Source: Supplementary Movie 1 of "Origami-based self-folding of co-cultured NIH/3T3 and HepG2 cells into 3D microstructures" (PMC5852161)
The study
The authors culture two cell lines together, mouse fibroblasts (NIH/3T3) and human hepatoma cells (HepG2), on microfabricated plates, and test cell viability and albumin secretion in these co-cultures.

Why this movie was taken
It follows plates carrying both cell types after alginate lyase is added. Each unit is 12 flat parylene plates (3 µm thick, sides 50 µm, gaps 5 µm) on an alginate layer over glass; the glass between units is coated with a polymer that resists cell adhesion. NIH/3T3 were seeded first and grown for 24 h, then HepG2 were added on top for 4 h. Alginate lyase degrades the alginate under the plates. The view is greyscale with no fluorescent marker, so the two cell types are not colour-coded. One panel shows many units. The printed clock (h:min:s) runs from 0 to about 84 s, roughly 1 s per distinct image; whether zero is the exact moment of lyase addition is not stated. The scale bar is unlabelled, probably 50 µm as in the matching figure.

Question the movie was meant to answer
What, if anything, happens to the plates and the cells on them after alginate lyase is added, over what time, and is it the same in all units?

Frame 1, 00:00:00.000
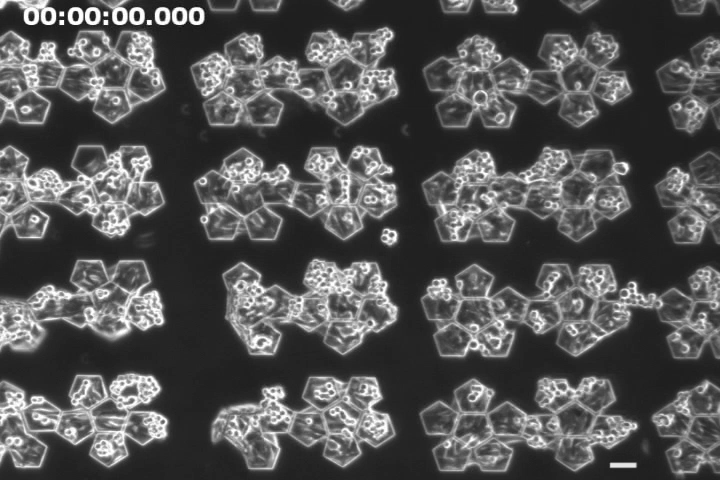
Fibroblasts have spread across these pentagonal plates and over the 5 µm gaps, so living cells are the only visible links in each flat, twelve-plate net. The thin, streaky texture running along and between plates is probably NIH/3T3 after 24 h of adhesion. The bright, rounded cells sitting singly or in grape-like clusters are probably HepG2, which have had only 4 h to attach, although no marker confirms either identity. The glass between units is almost bare, as expected from its adhesion-resistant coating, though one cell cluster reaches between two neighbouring units.

Spread fibroblasts are known to pull on their substrate through actomyosin bundles anchored at focal adhesions. While alginate holds the plates to the glass, that tension cannot move them. Lyase cuts the alginate, so the experiment asks whether cell tension can then lift and rotate the plates, with the bridging cells acting as hinges.

Most units are still flat, with sharp pentagonal outlines in a single focal plane. A few are not: in the lower left, several plates are foreshortened, overlapping or blurred at their outer edges, suggesting that they have already lifted. Release therefore probably began before this frame and is uneven, perhaps because of local differences in alginate loss or in cell coverage and tension.

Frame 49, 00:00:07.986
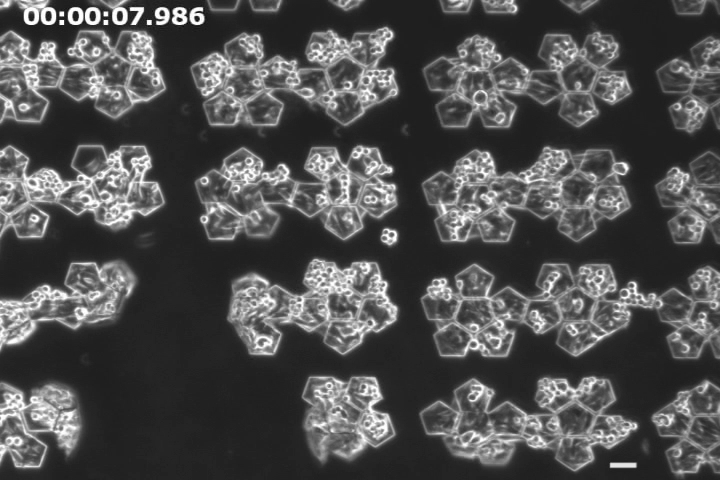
Stored cell tension is now folding the released plates, most strongly in the lower-left units. In one, two outer plates have tilted by about 4 s, the rest of that half gathers by 6 s, and by 8 s the half has swung onto its partner, leaving bare glass. In the next unit, the already curled half also swings over its partner between 6 and 8 s. Neither half drifts away, so bridging cells, probably fibroblasts, still hold the net together as hinges. The rounded cells, probably HepG2, are carried along with their plates.

Movement within seconds is too fast for cells to spread or build new stress fibres, so existing actomyosin tension is the likely driver, with alginate loss setting when each plate moves. Flow could help, but neighbouring units stay still. Single plates are now lifting in a few adjacent units while most others remain flat, perhaps because lyase reached the lower left first.

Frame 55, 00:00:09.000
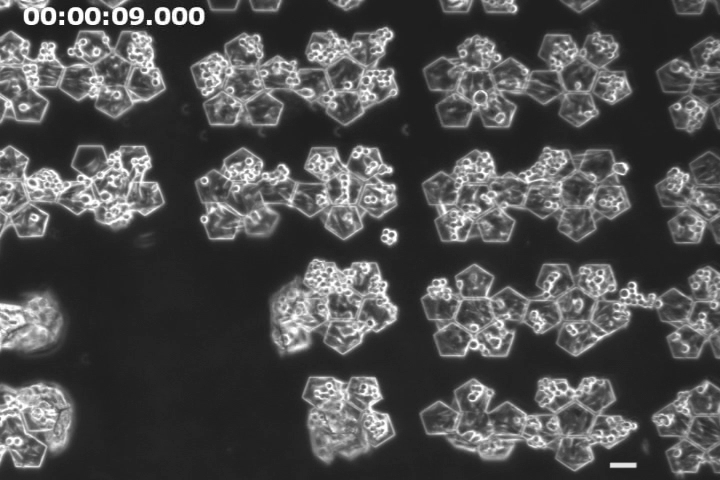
Cell tension folds two more half-nets inward in about one second. In the third row, the right half of the leftmost unit still held one flat plate at 8 s; by 9 s all its plates have gathered into a rounded, out-of-focus bundle drawn toward the rest of its unit. The curled left half of the neighbouring unit pulls in its last flat plate and moves against its own partner, which stays sharp and flat, so alginate probably still anchors that half as a base.

The two halves move in opposite directions, which weakens the idea that flow drives folding. The outer plates travel roughly 100 µm within a second, far faster than myosin motors slide actin. More likely, prestressed actin fibres recoil elastically once the last adhesion fails, and small shortenings at several hinges in series add up to a large swing.

The two bottom-row folds become slightly rounder and more compact. Most other units barely change, so release remains local.

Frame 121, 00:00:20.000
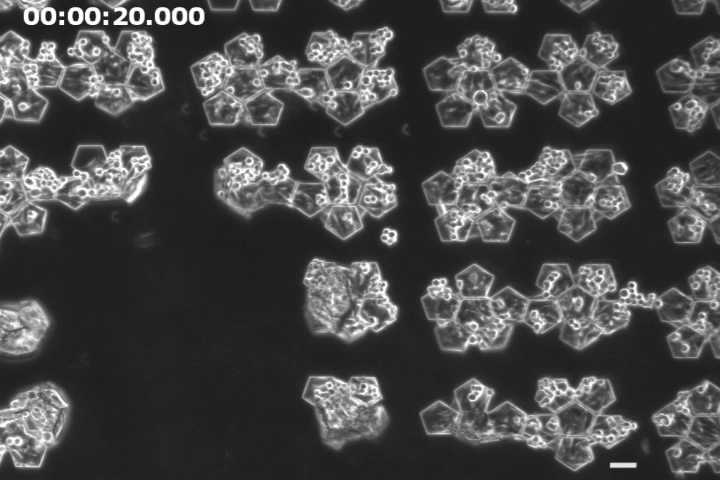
Cell tension is now closing the folded units more tightly and starting to fold neighbours above them. In the second row, the leftmost unit's right half draws in its lower and outer plates by about 14 s, leaving one outer plate edge-on. The next unit's left half curls abruptly between 10 and 11 s, then tightens by only about 20 µm.

In the third row, the swung half settles in steps rather than smoothly: it advances about 20 µm by 10 s, almost stalls until 15 s, then jumps about 25 µm farther over its partner within a second and slows again. A stall ended by a jump suggests that another alginate anchor gave way. The slowing after each jump fits viscoelastic relaxation, since severed stress fibres elsewhere retract viscoelastically over seconds (PMC4559901), against fluid drag and plates pressing together. The leftmost bundle does most of its shrinking by 10 s and then holds its compact shape. Below, the partner half draws in its right-hand outer plate by about 14 s but keeps two plates flat and sharp, so its anchorage is probably failing only in part.

Release appears to spread outward from the lower left, while most upper and right-hand units remain flat. That favours uneven alginate loss, though cell coverage could contribute. Rounded cells stay attached, and some are probably being enclosed.

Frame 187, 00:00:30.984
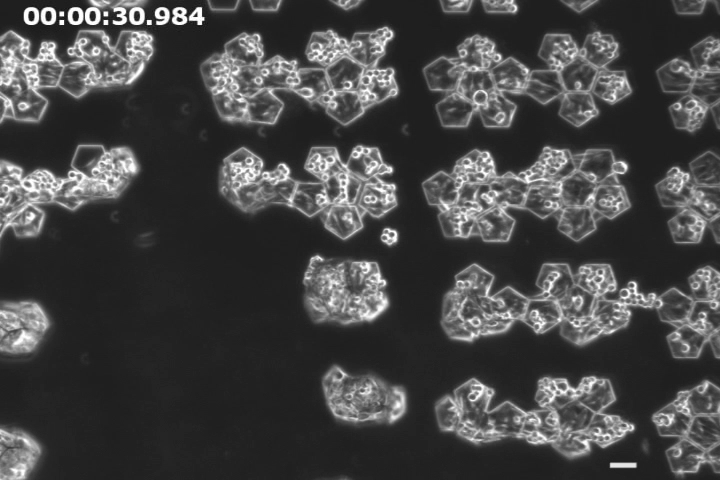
Cell tension is now closing whole units and pulling plates up in new ones. The bottom-row fold loses its last flat plates between 23 and 24 s, shrinks into a compact body and shifts about 20 µm, so the base half has probably lost its alginate anchor. The leftmost bottom bundle moves about 70 µm toward the field edge between 25 and 26 s, in the same step in which the last flat plate visible in its partner lifts away, so probably its own base let go. The two bodies move in different directions, again arguing against a shared current.

In the third column, the third-row unit's left half curls by 25-26 s and tightens by 27 s, while the unit below, whose lower plates had already begun to tilt, now lifts its outer plates. In the top row, one half-net folds within a second of 20 s; its neighbour stays flat until about 29 s, then curls by 31 s. The leftmost second-row unit also draws in its outer plate between 29 and 31 s. This fits stored tension held by a failing alginate anchor. The compact third-row leftmost bundle barely changes, perhaps because its plates now press together. Upper units farther right remain flat or nearly so.

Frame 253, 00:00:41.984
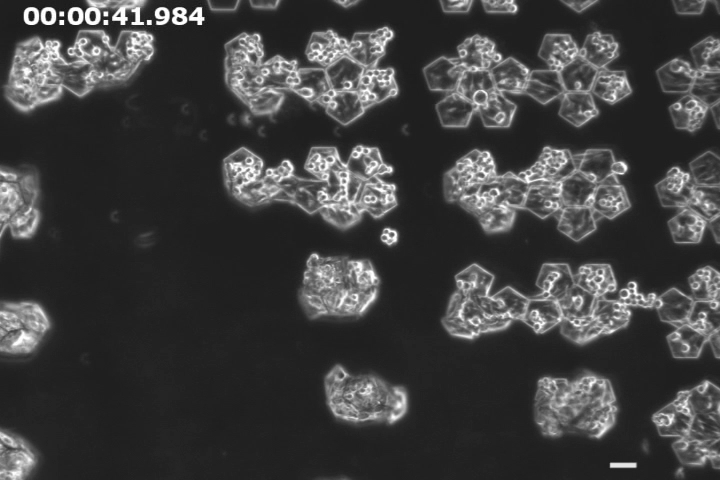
Cell tension now closes whole units in two steps: each half first curls into a cup, then one cup swings over the other. In the third column's bottom unit, the right half curls its outer plates between 31 and 36 s, and the left half folds onto it mostly within one second of 38 s. The leftmost second-row unit had a curled half since about 14 s but swings it inward only between 40 and 42 s. Such different waits suggest that the last alginate anchors, more than tension, set the timing. That half's last flat plate carries few cells, so weak local pulling may also have delayed it.

The leftmost top-row unit had already gathered the upper plates of its left half by about 36 s; between 40 and 42 s it pulls in the last flat plate and the whole cup lifts inward. The third column's second-row left half gathers over about 8 s. In the elongated second-row unit, the half opposite the early cup now raises its lower plate, so both halves of one net can curl while the joint stays open. A nearby loose cell cluster stays put, arguing against strong local flow unless it is stuck to the glass. Small fixed crescents come into view where a top-row plate lifts; similar ones already lay on bare glass, so they are more likely residue beneath the plate than cells being shed. The third column's top unit remains flat.

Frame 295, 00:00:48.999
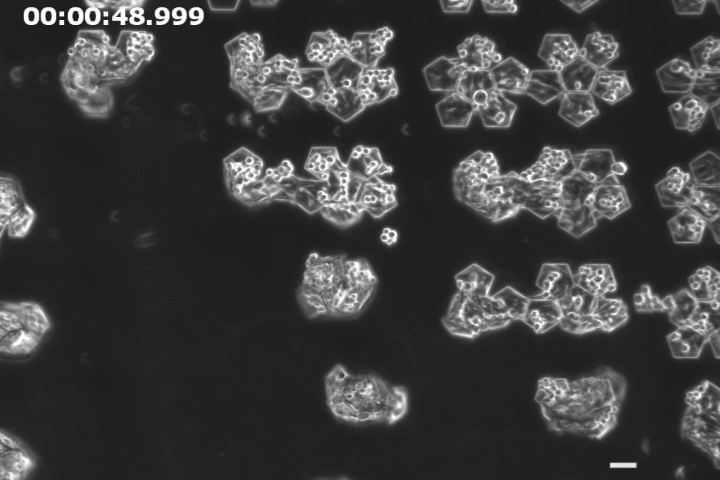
Cell tension swings another half-net inward, while a cell bridge between two units gives way. In the leftmost top-row unit, the curled half starts moving within a second of 42 s and has swung against its partner by about 44 s. It then barely advances, with its outer end out of focus. The partner hardly shifts and probably still acts as an anchored base. A fast swing followed by a stall fits release of stored tension, later opposed by crowded plates or drag.

In the third row, the rounded-cell cluster joining neighbouring units separates from the third-column unit between 47 and 48 s. It stays with the right-hand unit, whose nearest plate tilts inward in the same second, while the plate it left hardly moves until later. Probably the tilting plate's pull overcame the cluster's weaker attachment, although the break may have come first.

The bottom unit at the right edge gathers its left side, mostly after 45 s, and the third-column second-row half tightens by about 15 µm. The third column's top unit remains flat.

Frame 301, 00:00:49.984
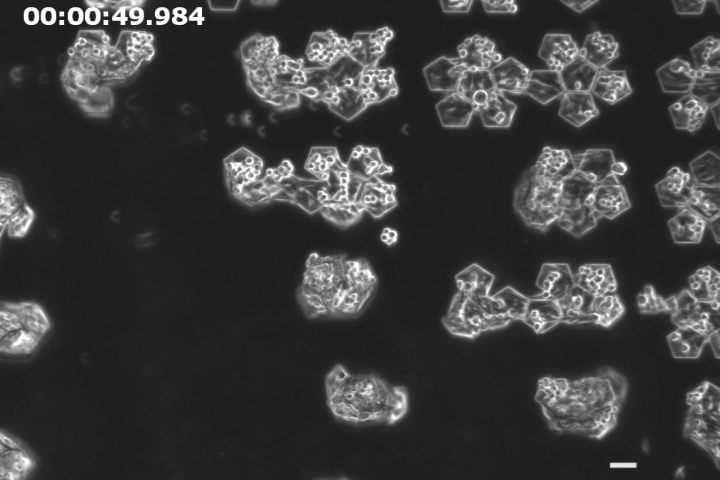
Cell tension swings the third column's second-row left half onto its partner within a second. The curled half had crept only about 15 µm over the preceding six seconds, then moved inward by about 120 µm and now rests, partly out of focus, against the nearest plates of its partner. Those partner plates keep sharp outlines and hardly shift, so alginate probably still anchors them as a base while bridging cells, probably fibroblasts, act as the hinge. This half took about 8 s to gather but about 1 s to swing, which fits sudden failure of its last anchor better than a surge in contraction.

In the unit below, the right half's lower plate folds nearly edge-on and draws its neighbour inward. In the top row, the second column's left half pulls up its last flat plate and moves about 25 µm toward its partner. The torn-off cell cluster is carried slightly toward its own unit as the plate it sits beside tilts further.

The loose cluster still stays put, and the third column's top unit remains flat.

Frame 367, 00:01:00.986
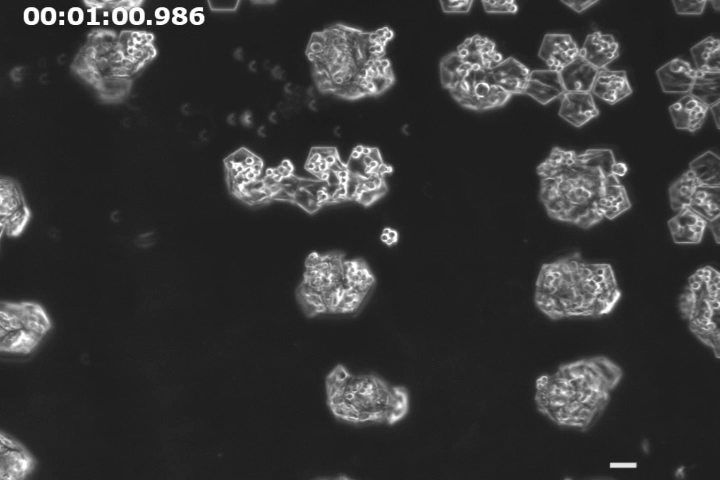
Cell tension now folds most of the units that were still open, including the last flat one in the third column. In the top row, the second column's curled half swings most of the way onto its partner within a second of 50 s and finishes by 52 s; by 60 s that partner raises its own lower plate. In the third column's third-row unit, the swing is caught midway: the cupped half blurs out of focus at about 55 s and lies over its partner by 56 s, so it arcs above the glass around its cell-bridged hinge rather than sliding.

The third column's top unit keeps both halves flat until about 55 s, then its left half gathers into a cup by 61 s while its right half stays flat. This supports local alginate failure setting the timing. The bottom fold becomes rounder between 55 and 56 s, probably as its base detaches. The leftmost top-row cup resumes its advance over its partner, which draws in one of its two flat plates by 61 s, so the earlier stall was not its end point.

At the right edge, the third-row unit curls and draws in the torn-off cluster, which therefore remains attached, and the second-row unit begins to lift one plate between 55 and 61 s.

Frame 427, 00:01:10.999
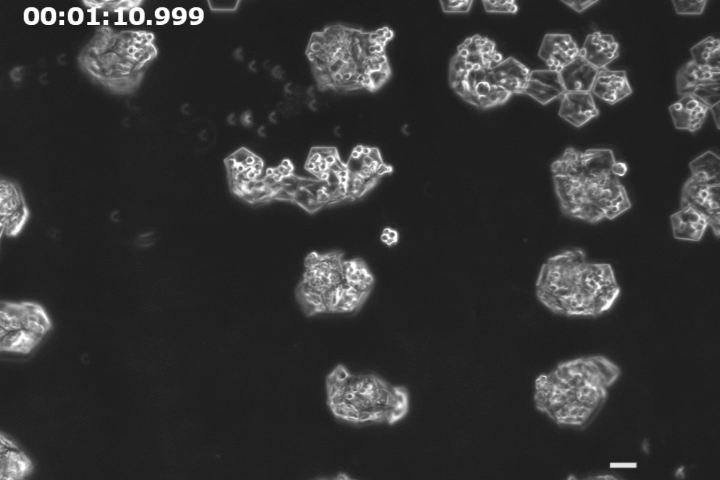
Cell tension is still closing units, but most of the motion is now slow tightening rather than abrupt swinging. In the third column's second-row unit, the folded half creeps about 25 µm farther over its partner at a nearly steady 2-3 µm per second. The partner's outer plates stay sharp and fixed, so alginate probably still anchors them. Creep that does not slow, more than ten seconds after the swing, is less like simple viscoelastic relaxation and may reflect continuing myosin contraction or gradual loss of remaining anchors. The folded halves of the first two top-row units also draw in slightly.

At the right edge, the third-row half leaves view between 65 and 68 s, probably swinging toward its off-screen partner. It takes its cells with it and leaves bare glass, so they hold to the plates better than to the coated surface. Above it, the second-row unit holds its partly lifted shape, while the top one begins lifting a plate between 65 and 69 s.

The third column's top unit tightens its cup while its right half remains flat. In the elongated second-row unit, the early cup does not move, yet the opposite half turns its right-hand plate nearly edge-on, so completion remains uneven even within one net. The loose cluster still does not move.

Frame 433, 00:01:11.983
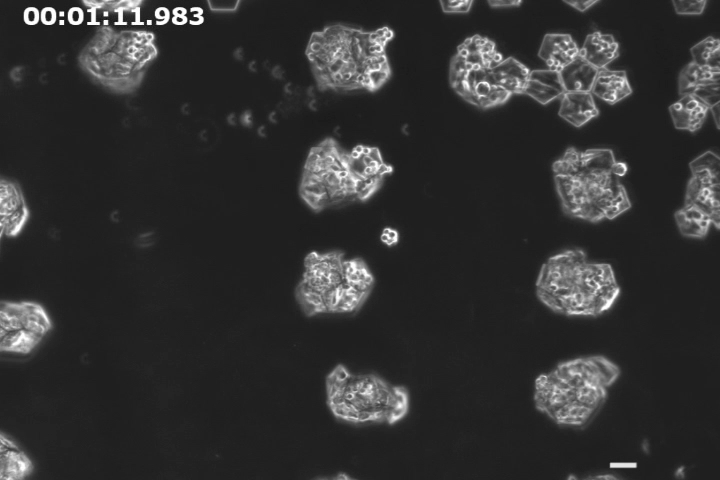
Cell tension snaps the elongated second-row unit shut in about one second, roughly a minute after its left half curled at 10-11 s. That half had tightened by about 40 µm, ever more slowly, until about 50 s and then stayed within about 2 µm for 20 s. Its outer end now travels roughly 150 µm and lies partly out of focus over its partner. The partner had already raised its lower and right-hand plates, but its outermost upper plate keeps its place and its rounded cells, so alginate probably still holds that side while bridging cells at the joint act as the hinge.

The still period just before the swing suggests that bridging cells can stay prestressed until the last anchor fails, without first contracting visibly harder. The rounded cells on the moving half no longer show as clear rings, as expected if its plates have turned over and are enclosing them. The nearby loose cluster does not move, which argues against a shared current unless it is stuck to the glass.

At the right edge, the second-row unit pulls its lower plate inward. The third column's top unit keeps its right half flat, so release remains uneven.

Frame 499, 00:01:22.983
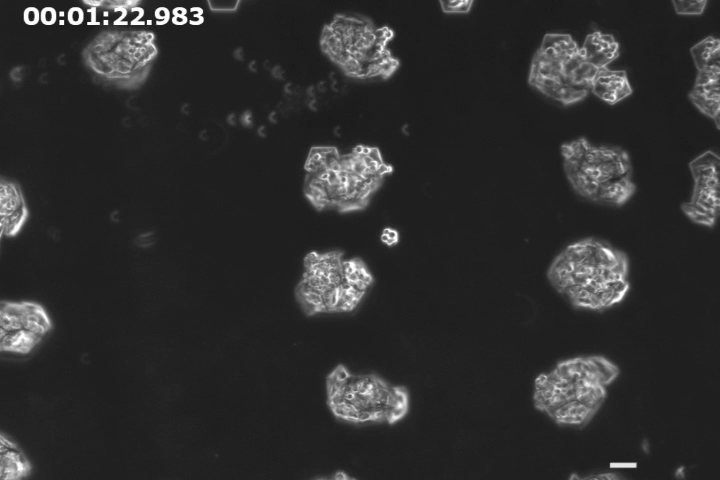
Cell tension is now closing the base halves that had held folded units in place. In the third column, the third-row unit draws in its last flat plates between 14 and 15 s past the minute, and the second-row unit collapses between 16 and 17 s. Both become compact and shift slightly. The second column's top unit does the same at 14-15 s, so alginate has probably let go beneath all three. A rounded cell at the second-row unit's corner is drawn in with its plate by about 19 s.

The third column's top unit finally releases: its flat half tilts one sparsely covered plate edge-on over several seconds, then the waiting cup swings about 135 µm onto that half between 21 and 22 s. Three of the base's plates, all bearing rounded cells, stay flat, so this fold is incomplete and cell-rich plates are not always the first to move. At the right edge, the two units still in view keep drawing in plates.

The second column's lower two units barely change, probably because packed plates and cells now balance cell tension; in simpler two-plate nets, folding continues until cells on the plates block it (PMC3521028). The nets thus share a folding sequence, but each runs it on its own schedule, most likely set by local alginate loss.

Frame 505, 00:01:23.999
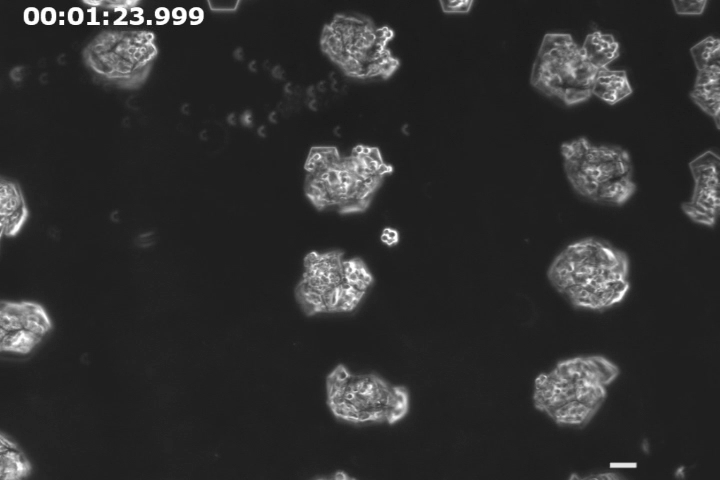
Cell tension has passed from fast swinging to slow settling in the last unit to fold. In the third column's top unit, the cup that swung over at 21-22 s past the minute draws its outer edge in by only about 5-8 µm and shifts over its partner. Two rounded-cell-laden plates of that partner stay sharp and fixed, so alginate probably still holds them. The elongated second-row unit also settles slightly. This deceleration, from about 135 µm in the swing to a few micrometres per second, fits elastic recoil followed by viscoelastic relaxation, with plate crowding and drag opposing it.

Most other units barely change, and the compact ones have probably reached a balance between cell tension and packed plates. Closure is still uneven: the two right-edge units still in view are only partly lifted, and plates at the upper edge look flat. Over 84 s, then, the nets share curling and swinging but differ widely in start and completion, probably through local alginate loss, with cell coverage contributing. Most cells appear to stay with their plates, but the movie cannot show whether they remain viable.

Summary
Spread cells, probably mostly NIH/3T3, bridge the gaps between rigid plates and act as living hinges. Their actomyosin tension is probably stored while alginate holds the plates to the glass, then released as lyase removes that anchor. At 0 s most nets lay flat, but a few plates had already lifted. Each half-net typically curled into a cup, then swung over its partner around the cell-bridged joint, often within 1-2 s. The partner usually kept some plates flat as a base and sometimes closed later.

Of the eight units fully in view, two had swung shut by about 9 s, one by 40 s, two at 50-51 s, one by 56 s, one at 71-72 s and the last at 81-82 s. Later tightening took several forms: decelerating creep that fits viscoelastic relaxation, stalls ended by a further jump, and one steady creep that may reflect myosin contraction or gradual anchor loss. Rounded cells, probably HepG2, mostly travelled with their plates, and some were probably enclosed.

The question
After lyase addition the plates lift, tilt and fold into compact, cell-bearing bodies, and most cells stay attached. All eight complete units swung half over half within 84 s, but not together: compare 20 s (two shut), 48.999 s (three), 1:10.999 (six) and 1:23.999 (all eight). Even then, the top third-column unit kept flat plates. Of the units cut by the right edge, the lower two half-nets had left view and the upper two were only partly lifted.

The movie answers clearly what happens and that timing differs between units. It answers duration only partly, because folding had begun by 0 s and the moment of lyase addition is unknown. It does not prove that cell tension is the force, nor show viability or cell identity. In similar parylene nets, NIH/3T3 traction is credited with the folding, and most cells were viable afterwards (PMC3521028).

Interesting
First, the elongated second-row unit curled at 10-11 s but swung only at 71-72 s. Its cup crept about 40 µm by 50 s, then stayed still for 20 s before swinging about 150 µm in a second. Cells may store elastic prestress that outlasts the wait, with the final anchor acting as a trigger. Moderately sure. Cutting bridging cells by laser, adding blebbistatin before or after lyase, and imaging labelled alginate would separate prestress, active contraction and anchor failure.

Second, the bottom row mostly folded before the top, and within units the plates facing the bottom row generally moved before those facing the top. That suggests alginate loss advancing from one side. The upper plates also tended to carry more rounded cells, and within half-nets cell-rich plates moved somewhat later, so coverage could instead delay them. It does not look as if sparse coverage is what generally delays plates, although two sparse plates did move late. Low confidence in the cause. Repeating with lyase added from the opposite side, and counting labelled fibroblasts per hinge, would separate the two.

Third, a rounded-cell cluster joining two units tore from one at 47-48 s and stayed with the other, whose plate tilted in the same second. Its attachments may differ in strength. Confident of the separation, unsure of the cause. Labelling both cell types, E-cadherin and focal adhesions would show which junction fails.

